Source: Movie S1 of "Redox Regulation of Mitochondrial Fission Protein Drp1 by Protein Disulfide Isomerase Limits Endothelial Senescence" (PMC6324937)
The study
The authors work with human umbilical vein endothelial cells (HUVECs) in culture, and with mice, and ask what the thiol oxidoreductase PDIA1 does in endothelial cells. They lower PDIA1 with siRNA and examine mitochondrial shape and dynamics, reactive oxygen species, the fission protein Drp1 and endothelial function.

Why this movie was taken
It is one of a pair of real-time recordings comparing mitochondria in HUVECs given control siRNA or PDIA1 siRNA. By the order in the text this should be the control siRNA cell, but no label in the frames or caption confirms this, so the treatment is unsure. Mitochondria are shown in red with the live dye TMRM at a low concentration (50 nM); TMRM accumulates in mitochondria according to their membrane potential. Single panel, confocal microscopy, 100× objective. The file has 150 frames of 499 by 276 pixels. The frame interval, total duration and scale are not given, and no clock or scale bar is visible.

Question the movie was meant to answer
How do the shape and connections of the mitochondrial network behave over time in a living endothelial cell under this siRNA condition?

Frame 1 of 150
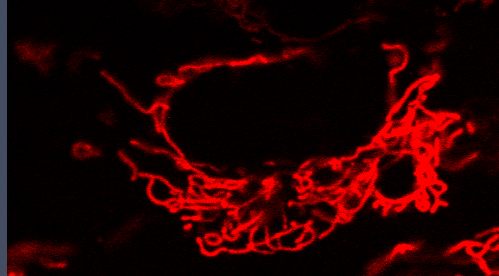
This endothelial cell keeps its mitochondria as a largely elongated, perinuclear network. Long, curving tubules, some apparently branched or looped, wrap the large dark oval that is almost certainly the nucleus, which excludes TMRM. They crowd along one side of it and at one end, where they also encircle a smaller unstained space, perhaps a vacuole. Only a few short pieces and small rings lie apart, so fragmentation does not dominate, although tubules leaving the thin confocal section can look broken.

TMRM is a cation drawn into the matrix by the inner-membrane potential, so its retention along these tubules shows that they are energised; the saturated tangle probably reflects overlap as much as higher potential.

In mammalian cells generally, mitofusins and OPA1 fuse the outer and inner membranes, Drp1 assembles on the outer membrane and constricts tubules to divide them, and motors move them along microtubules. Network shape reflects the balance of these processes. The experiment asks whether PDIA1, a thiol oxidoreductase, influences that balance, possibly through the redox state of Drp1. This is probably the control siRNA cell, but that is unconfirmed, and one frame cannot reveal fission or fusion rates.

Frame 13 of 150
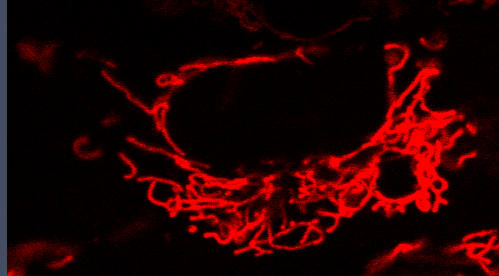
The mitochondrial network remodels locally while its overall layout holds. Tubules around the nucleus and around the smaller unstained space keep their positions, probably held by microtubules and crowding, whereas those at the outer edge of the perinuclear mass change most. There, a long marginal tubule running beside a small ring loses its continuity early in the interval. One part curls, then relaxes into a short wavy tubule as the ring fades, while the other stays with the neighbouring loops. On the nucleus's flank, a thin tubule joined to a loop develops a gap by the end.

Both breaks fit Drp1-driven fission, but a bend out of the thin optical section would look the same; lasting separation would favour fission. The isolated ring now appears as an open C, which could be opening or tilting.

The tubules on both sides of these gaps retain TMRM, so there is no sign of depolarisation, and elongated forms still predominate. So far, this looks like ordinary turnover rather than progressive fragmentation.

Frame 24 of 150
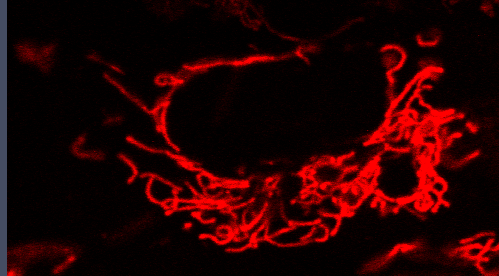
The network undergoes its clearest probable fission so far. A long tubule runs along the nuclear border, linking the perinuclear tangle to the mitochondria around the smaller unstained space. It narrows to a thin bridge by frames 19-20, parts by frame 22, and the gap then widens as the two tips draw apart. A narrowing followed by separation is what Drp1 constriction would produce, in other cells often at sites pre-squeezed by ER and actin. The parting tips suggest the tubule was under tension, from motors or tethers. Both tips stay sharp, so a bend out of the section is less likely, though not excluded.

Both sides retain TMRM, so the break is not accompanied by visible depolarisation. Elsewhere, the isolated C spreads into an open, bent rod, favouring real uncurling over tilting, and a side branch near the cut network lifts and curls at its tip. The rest remains elongated and densely interwoven, so one break has not tipped the network toward fragmentation.

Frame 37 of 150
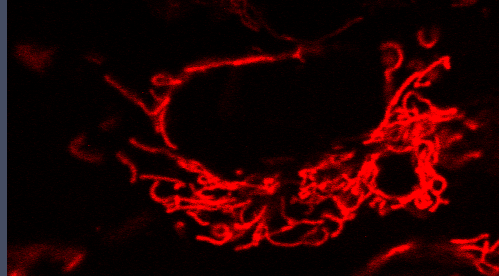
The break along the nuclear border persists: its two tips stay apart throughout, which strengthens the case for true fission. No rapid refusion follows, and both sides keep their TMRM.

Near that cut, the network reshapes further. The slender side branch between the long outer tubule and the lower tangle separates late, around frames 33-37. A short hooked stub stays by the tubule while the other part bows into an arch over the tangle. This could be a second fission with elastic recoil, or simply the detachment of an overlapping tubule. The outer tubule meanwhile straightens and its tip pushes outward, probably drawn by motors along microtubules.

Beneath the nucleus, a blunt tubule end now reaches a neighbouring cluster, a candidate fusion, although contact without membrane merging would look identical. The detached bent rod has rounded again, so its earlier opening was probably reversible flexing. Elongated, energised tubules still dominate, with no cumulative fragmentation.

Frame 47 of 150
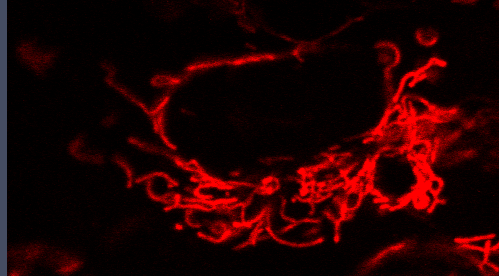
The network keeps remodelling by small, local rearrangements. In the lower tangle, a closed mitochondrial loop opens by about frames 42-44: its lower arc now ends freely, and a short upright tubule stands beside it. Fission at the junction, perhaps followed by elastic recoil, would do this, but so would two overlapping tubules sliding apart.

Near the outer tubule, the hooked stub noted earlier swings in to lie alongside it, while the tubule kinks. That is close contact without demonstrable fusion. At the opposite edge of the mass, a hooked tubule curls into a nearly closed loop, and the isolated C closes almost to a ring, so tubules here bend readily.

A faint strand now runs along the nuclear border across the earlier break. It may be a tubule just outside the section or a thin reconnection, so my confidence in that fission should drop slightly. Tubules in focus remain energised and mostly elongated, with no drift toward fragmentation.

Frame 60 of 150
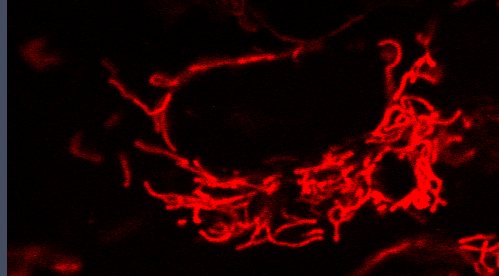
A single mitochondrion on the outer flank loses its TMRM, most likely because its inner membrane depolarises. The hooked tubule that formed the upper half of the nearly closed loop is bright at frame 54, falls to about 40% at frame 55 and is a barely visible outline by frame 56. The fading outline keeps its shape and place, so it neither springs open nor swings away. The arc beneath it and the short rod at its end stay bright and sharp, so a focal shift explains this poorly. It also shows that the loop was two overlapping or touching mitochondria, electrically separate although they looked joined. In other cells TMRM illumination itself can trigger such single-organelle events, probably by opening the permeability transition pore [PMC4244163]; the cause is not visible here.

At the other end, the thick projection beyond the smaller unstained space thins to a single tubule with an upturned tip, probably as overlapping tubules slide apart or leave the section. The isolated ring loses its form late and comes close to the outer tubule's tip. Along the unstained space's nuclear side, a thick tubule becomes a row of short pieces from about frame 51, possibly fission, possibly undulation through the section.

The strand along the nuclear border never becomes a robust tubule, so the earlier break probably still stands. Most other mitochondria remain TMRM-bright and elongated.

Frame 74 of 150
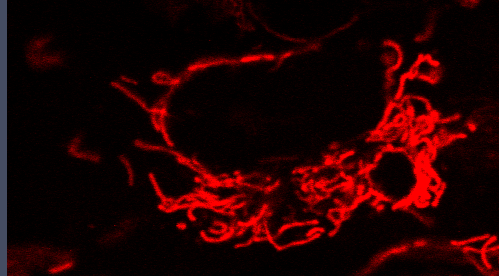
The most informative change in continuity is a recovery. The row of short pieces along the nuclear side of the unstained space becomes a nearly continuous rim from about frame 67, and it persists to frame 74. Several fusions in quick succession could do this, but one tubule settling back into the optical section is simpler, so my earlier suggestion of fission there now looks less likely.

Elsewhere, mitochondria bend and shift. The long tubule at the lower edge changes from a smooth arc to a sharp V between about frames 69 and 72, probably pulled at one point by a motor or tether, and it does not break. At the far tip beyond the space, a small terminal piece separates from the loop and drifts off as a dim strand. On the nucleus's opposite flank, a faint end segment comes to lie alongside its neighbour's tip. Either could be fission or overlapping tubules parting.

The hooked mitochondrion that dimmed on the outer flank stays dark throughout, so its loss of potential is not a brief flicker. Diffuse TMRM over the nucleus is now about twice its level at frame 1, as expected if some dye has moved from matrix to cytosol, although focal change could contribute. Most in-focus tubules stay bright and elongated.

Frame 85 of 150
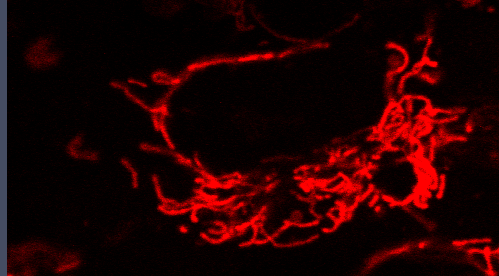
The network loosens around the smaller unstained space. Its nuclear-side rim breaks into separate pieces again from about frames 79-85. Repeated loss and return fits a tubule undulating through the optical section better than repeated fission and fusion. On the space's outer side, a tubule that was looped onto the dense bundle becomes a short rod standing clear of it. This is a better fission candidate, though a hidden link remains possible.

At the cell's far end, a terminal loop opens by about frame 83 and one arm reaches outward toward a faint strand, probably by elastic uncurling, motor pulling or both. Along the opposite nuclear border, the faint end segment brightens and becomes nearly continuous with its neighbour, through fusion or simply by coming into focus. The sharp V relaxes to a shallow curve, so whatever bent it was temporary.

The separated pieces stay TMRM-bright, so these breaks are not losses of potential, whereas the hooked mitochondrion on the outer flank is still dark. Losses and gains of continuity coexist, with no clear net fragmentation.

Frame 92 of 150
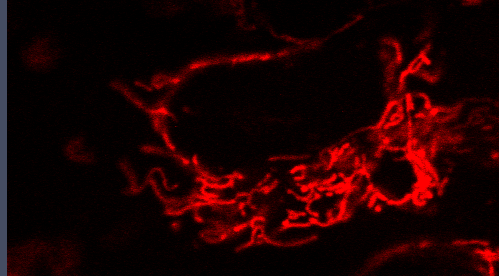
A mitochondrion on the outer flank probably regains its membrane potential. A wavy tubule is absent at frame 87, shows as a faint outline at frame 88, is dim but thin and sharp at frame 89, and brightens by frames 90-92. Its course, from the short rod over an arch to a hooked tip, matches the hooked tubule that lost its TMRM at frames 54-56. The simplest reading is one mitochondrion that stayed dark for about 33 frames and then repolarised and took TMRM back up; its outline is narrow while still dim, unlike a tubule drifting into focus. The upright tubule beneath it stays, so the wavy one does not replace it. The section begins to shift at about the same time, so entry into focus is not fully excluded.

That shift explains most other changes. The outer projections beyond the unstained space, the isolated C and other peripheral mitochondria soften together from about frame 89, while thin strands along the nuclear border sharpen. Because they are widely separated and change together, their softening is weak evidence of depolarisation.

A slender, straight tubule spans from the arch above the unstained space to the dense bundle beside it, emerging between frames 90 and 92; an existing bridge entering focus is the simplest cause. The sharper nuclear-border strands also slightly weaken my case for the earlier fission there. Net fragmentation is not evident.

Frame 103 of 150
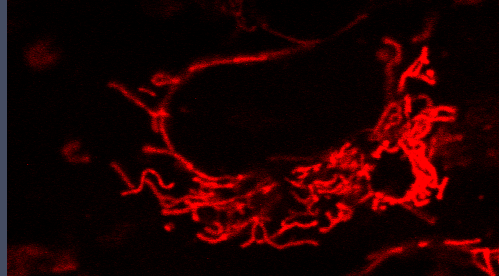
The optical section's relation to the cell probably shifts back, so the mitochondria that had softened together were mostly out of focus rather than depolarised. The isolated C, the outer tubules and the projections beyond the unstained space regain sharp TMRM signal, while the strand along the nuclear border dims.

The wavy tubule on the outer flank keeps and even gains TMRM as the section returns. That supports repolarisation of the earlier dark mitochondrion over a passing focal effect. It touches the short rod's end, as it did before it dimmed; because the rod stayed bright while its neighbour was dark, that earlier contact was not electrical continuity, and contact now does not show fusion.

The slender bridge from the arch to the dense bundle persists until about frame 101, then its middle disappears by frame 103, leaving a bright upper stub. Fission or retraction could do this, but neighbouring loops also dim as others sharpen, so loss from focus is equally plausible.

In the lower tangle, a long curved tubule bends near its middle and by about frames 101-102 ends as two well-focused, TMRM-bright pieces with a narrow gap, a better fission candidate. Elongated tubules still predominate, without clear net fragmentation.

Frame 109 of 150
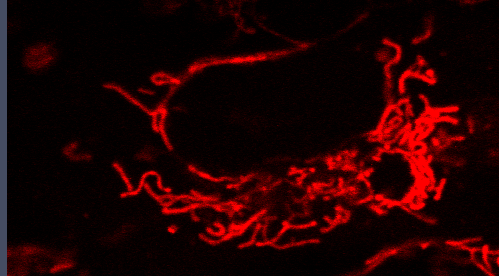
A branch on the nucleus's flank loses its TMRM, probably as one depolarising mitochondrion. The side branch with a swollen tip, crossing the end of the nuclear-border tubule, is bright to frame 106, falls to about half by frame 107 and near a quarter by frame 108, leaving a faint hooked outline at its old place. The thick segment running down from the crossing thins to a single tubule over the same frames, as if one of two overlapping mitochondria had gone dark. The border tubule's end, the lower segment and the wavy tubule nearby all stay bright, so departure of this one branch from the section is possible but less likely. The gap left by frame 109 is therefore weak evidence for fission: the branch seems to have bridged two mitochondria that were already separate.

Above the unstained space, the arched tubule opens by about frame 106 into a hook with a free tip, through fission or loss of part of it from focus. Meanwhile the rim beneath becomes more continuous, again fitting undulation.

The wavy outer tubule still meets the short rod, in lasting contact without proof of fusion. Elsewhere TMRM stays bright in focused tubules, and elongated forms persist.

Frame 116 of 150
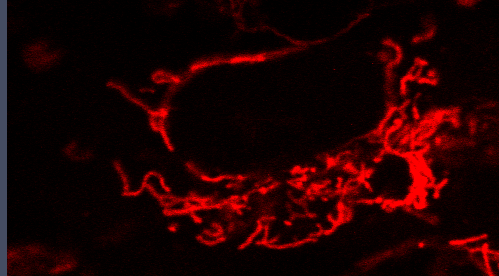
The network gains a probable connection along its lower edge. The long tubule there ends short of the cluster below the unstained space until about frame 114, then by frame 116 an almost continuous arc joins them. Mitofusin- and OPA1-driven fusion could do this, but so could contact or a linking segment entering the optical section, and one frame cannot show that it lasts.

Other mitochondria disappear whole. Above the unstained space, the hook with the free tip is bright at frame 111 and gone at frame 112, and in the lower tangle one of the two pieces parted earlier dims from about frame 111, leaving only a small bright knob by frame 114. Loss of potential would do this to single mitochondria, but the section is moving too, so neither is secure.

The slender bridge to the dense bundle reappears around frames 111-114, then loses its lower half, leaving a short upper rod. Its return where the earlier bridge vanished favours focal loss over fission for that disappearance. Nearby, another tubule comes to meet the rim by frame 116, a fusion candidate, while the rim's nuclear side opens again.

Nuclear-border strands sharpen as the isolated C and part of a neighbouring mitochondrial group blur, which fits a further focal shift. The wavy outer tubule still meets its rod; no net fragmentation is evident.

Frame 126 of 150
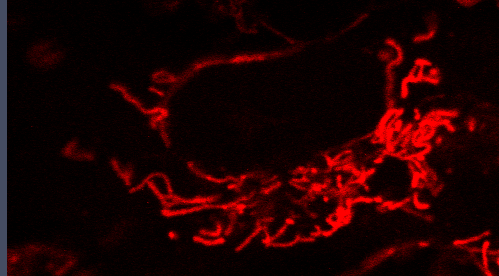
The outer part of the dense mitochondrial bundle beside the unstained space begins to lose its TMRM. From about frame 121 individual strands become resolvable, and at frames 124-126 the outer strands and the rod attached to them dim to about half, in place and still outlined as a loop, while the inner strands remain saturated. Depolarisation of one or a few mitochondria fits this better than a focal shift that would spare their neighbours, although tilt of the bundle is possible. A short hooked tubule stands apart at its lower end; fission could have freed it, but tubules sliding apart are at least as likely. The tubule along the nucleus's far border also begins to dim at frame 126.

Connections also form. The rim beneath the space joins the neighbouring cluster as a continuous tubule from about frame 121, and the lower-edge arc stays largely intact after frame 116, through fusion or steady contact. Nearby, a small bright piece becomes the tip of a rod reaching the lower-edge tubule, which could be fusion or a hidden shaft entering focus.

On the outer flank, a narrow gap opens between the wavy tubule and its rod by frames 125-126, so their long contact probably never was fusion. Gains and losses of continuity coexist, and some losses are now of potential rather than of membrane continuity.

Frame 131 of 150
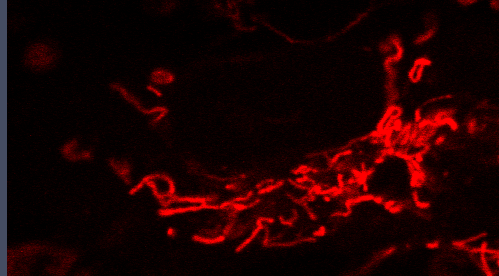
Several mitochondria collapse their membrane potential within a few frames, the clearest physiological change so far. The tubule along the nucleus's far border and the stub continuing it on the flank go dark between frames 126 and 129, falling close to background along their whole length and leaving a faint trace at the old position. The ring and thin tubules overlapping it stay visible and stand out more clearly, so it depolarised as one electrically continuous unit; a focal shift would not spare structures lying against it. Diffuse TMRM over the nucleus rises in the same frames, as released dye would cause.

The bundle's outer strands brighten briefly to frame 128, then vanish by frame 129 into a haze, a flicker followed by loss. Beyond the bundle, a branched mitochondrion loses both its projecting arm and its stem by frame 130, leaving faint marks in place, while the loop that seemed part of it stays bright and was therefore separate. The cluster below the unstained space dims to about half by frame 130-131, whereas the adjoining lower-edge arc stays brighter, so that junction was probably contact rather than fusion.

Strands arching over the bundle and along the nuclear border sharpen, so some focal movement also occurs. The rod reaching the lower-edge tubule gives way to a short, separate hook. The visible network shrinks mainly by losing TMRM, not by demonstrated fission.

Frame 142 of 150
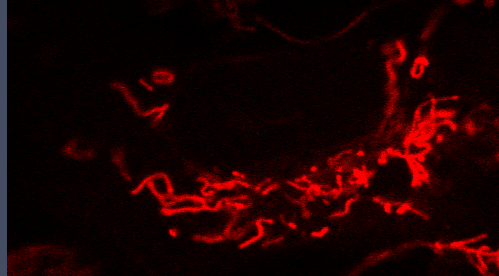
Mitochondria keep losing potential one unit at a time. Between frames 140 and 142 the looped mitochondria by the nucleus, together with the long strand running from them along the nuclear border, lose most of their TMRM. At frame 142 their loops are still faintly outlined in place, while the bundle and the upright tubule touching them stay bright, so depolarisation of one connected unit explains this better than a focal shift.

The lower-edge arc loses its middle the same way: it fades in place over frames 132-135 and is a faint trace at frame 134. The short rod and bright knob that remain were probably separate mitochondria lying against it, rather than fragments made by fission. The hook below the dense bundle also dims where it stands and is gone by about frame 134, while a blurred strand beside the neighbouring cluster sharpens into a distinct arm, probably by coming into focus.

A true division is still possible beneath the unstained space. The tubule there is continuous until about frame 136, then parts from the wavy segment beside it by frame 137. That segment dims for a frame, recovers at once and stays sharp, but the gap remains. Drp1 constriction could do this; so could loss of TMRM from a linking mitochondrion.

Short pieces seem commoner in the lower tangle, partly because dark mitochondria no longer connect them to view.

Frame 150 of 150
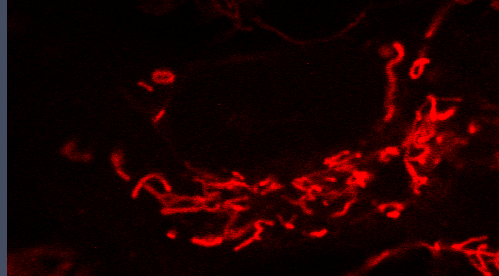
Loss of potential in single mitochondria continues to the end of the movie. On the outer flank, the V-shaped tubule drops to about half its TMRM between frames 145 and 146, recovers slightly at frame 147, then fades almost to background by frame 150. Its faint outline stays in place, while one short arm and the nearby ring remain bright. A flicker followed by loss fits unstable polarisation better than departure from focus, and the surviving arm was probably a separate mitochondrion lying across it.

The short mitochondria on the unstained space's nuclear side lose their link to the dense bundle by frames 143-145, and the gap persists although they brighten again. That modestly favours fission, but a linking stretch may lie outside the section or have gone dark. The bundle's thick lower fork thins to one main tubule, as neighbouring strands separate, dim or leave focus. Beneath the space, the straight tubule loses its tail after about frame 146 and becomes a compact, curled piece, by folding or tilting, with no released fragment to support fission.

The remaining mitochondria are TMRM-bright, mostly short around the unstained space and longer on the flank. Diffuse TMRM over the nucleus is about three times its level at frame 1. Overall, this cell moves from an energised network towards a mixture of bright and dark mitochondria, without demonstrated net fragmentation; rates and siRNA identity remain unknown.

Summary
The endothelial cell begins with an energised, mostly tubular mitochondrial network around its nucleus and a smaller unstained space, and ends with a mixture of bright and dark mitochondria. In mammalian cells, mitofusins and OPA1 join tubules, Drp1 divides them, and motors and tethers move and bend them; none of these is labelled here. Until about frame 50 the tubules bend, slide and change contacts; the clearest fission candidate narrows and parts along the nuclear border in frames 19-24, though a faint strand later crosses the site. Then single mitochondria lose TMRM in place within a few frames while touching neighbours stay bright: a hooked tubule on the outer flank (54-56), probably a branch on the nucleus's flank (106-108), the tubule along the far nuclear border (126-129), an arm of an outer mitochondrion (130), the lower-edge arc (132-135), looped mitochondria by the nucleus (140-142) and a V-shaped tubule (145-150). Depolarisation is the best explanation. The first probably recovers at frames 88-92. The thresholded mitochondrial area falls about 40% from the opening frames to about frame 140, while diffuse TMRM over the nucleus rises about threefold, as expected if dye leaves the matrix. Bleaching and focal shifts, clearest around frames 89-103, contribute.

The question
The movie answers partly. The network is dynamic and starts well connected, and gains and losses of continuity coexist. But TMRM shows only polarised mitochondria, so the late sparse, shorter-looking network (frames 126-150) largely reflects mitochondria going dark, not demonstrated fission. The events also reveal connections: what loses TMRM together was probably electrically continuous (the far border tubule with its flank stub), whereas several apparent junctions joined separate mitochondria. The best fission candidates are frames 19-24, 101-102 and 136-137; no fusion is secure. The companion Movie S2 starts as mostly short rods and dots and loses nearly all its mitochondrial TMRM by the end, which fits this cell being the control, but neither file is labelled. One cell each, without a frame interval, cannot give rates or the effect of PDIA1.

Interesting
1. Mitochondria depolarise one unit at a time, and one seems to recover after about 33 frames. TMRM illumination can induce such flickering, reduced by cyclosporin A, in myotubes [PMC4244163], and modelling links light-driven reactive oxygen to transient, then lasting, pore opening in heart cells [PMC9146742]. I am fairly sure of the dye loss, moderately sure that it is depolarisation, unsure that light causes it. Test with lower light, cyclosporin A, antioxidants and a potential-independent matrix marker.

2. If light stress is the cause, the two siRNA conditions may differ in how well their mitochondria withstand it, and not only in shape. S2 loses more TMRM than this cell, which is a guess from one pair. Test with many cells at matched light dose, counting depolarisations per mitochondrial length.

3. Mitochondria surround the unstained space early but only partly border it at frame 150. It could be a vacuole, lipid droplet or nuclear lobe; confidence in its identity is low. Test with LAMP1, BODIPY and DNA stains and z-stacks.

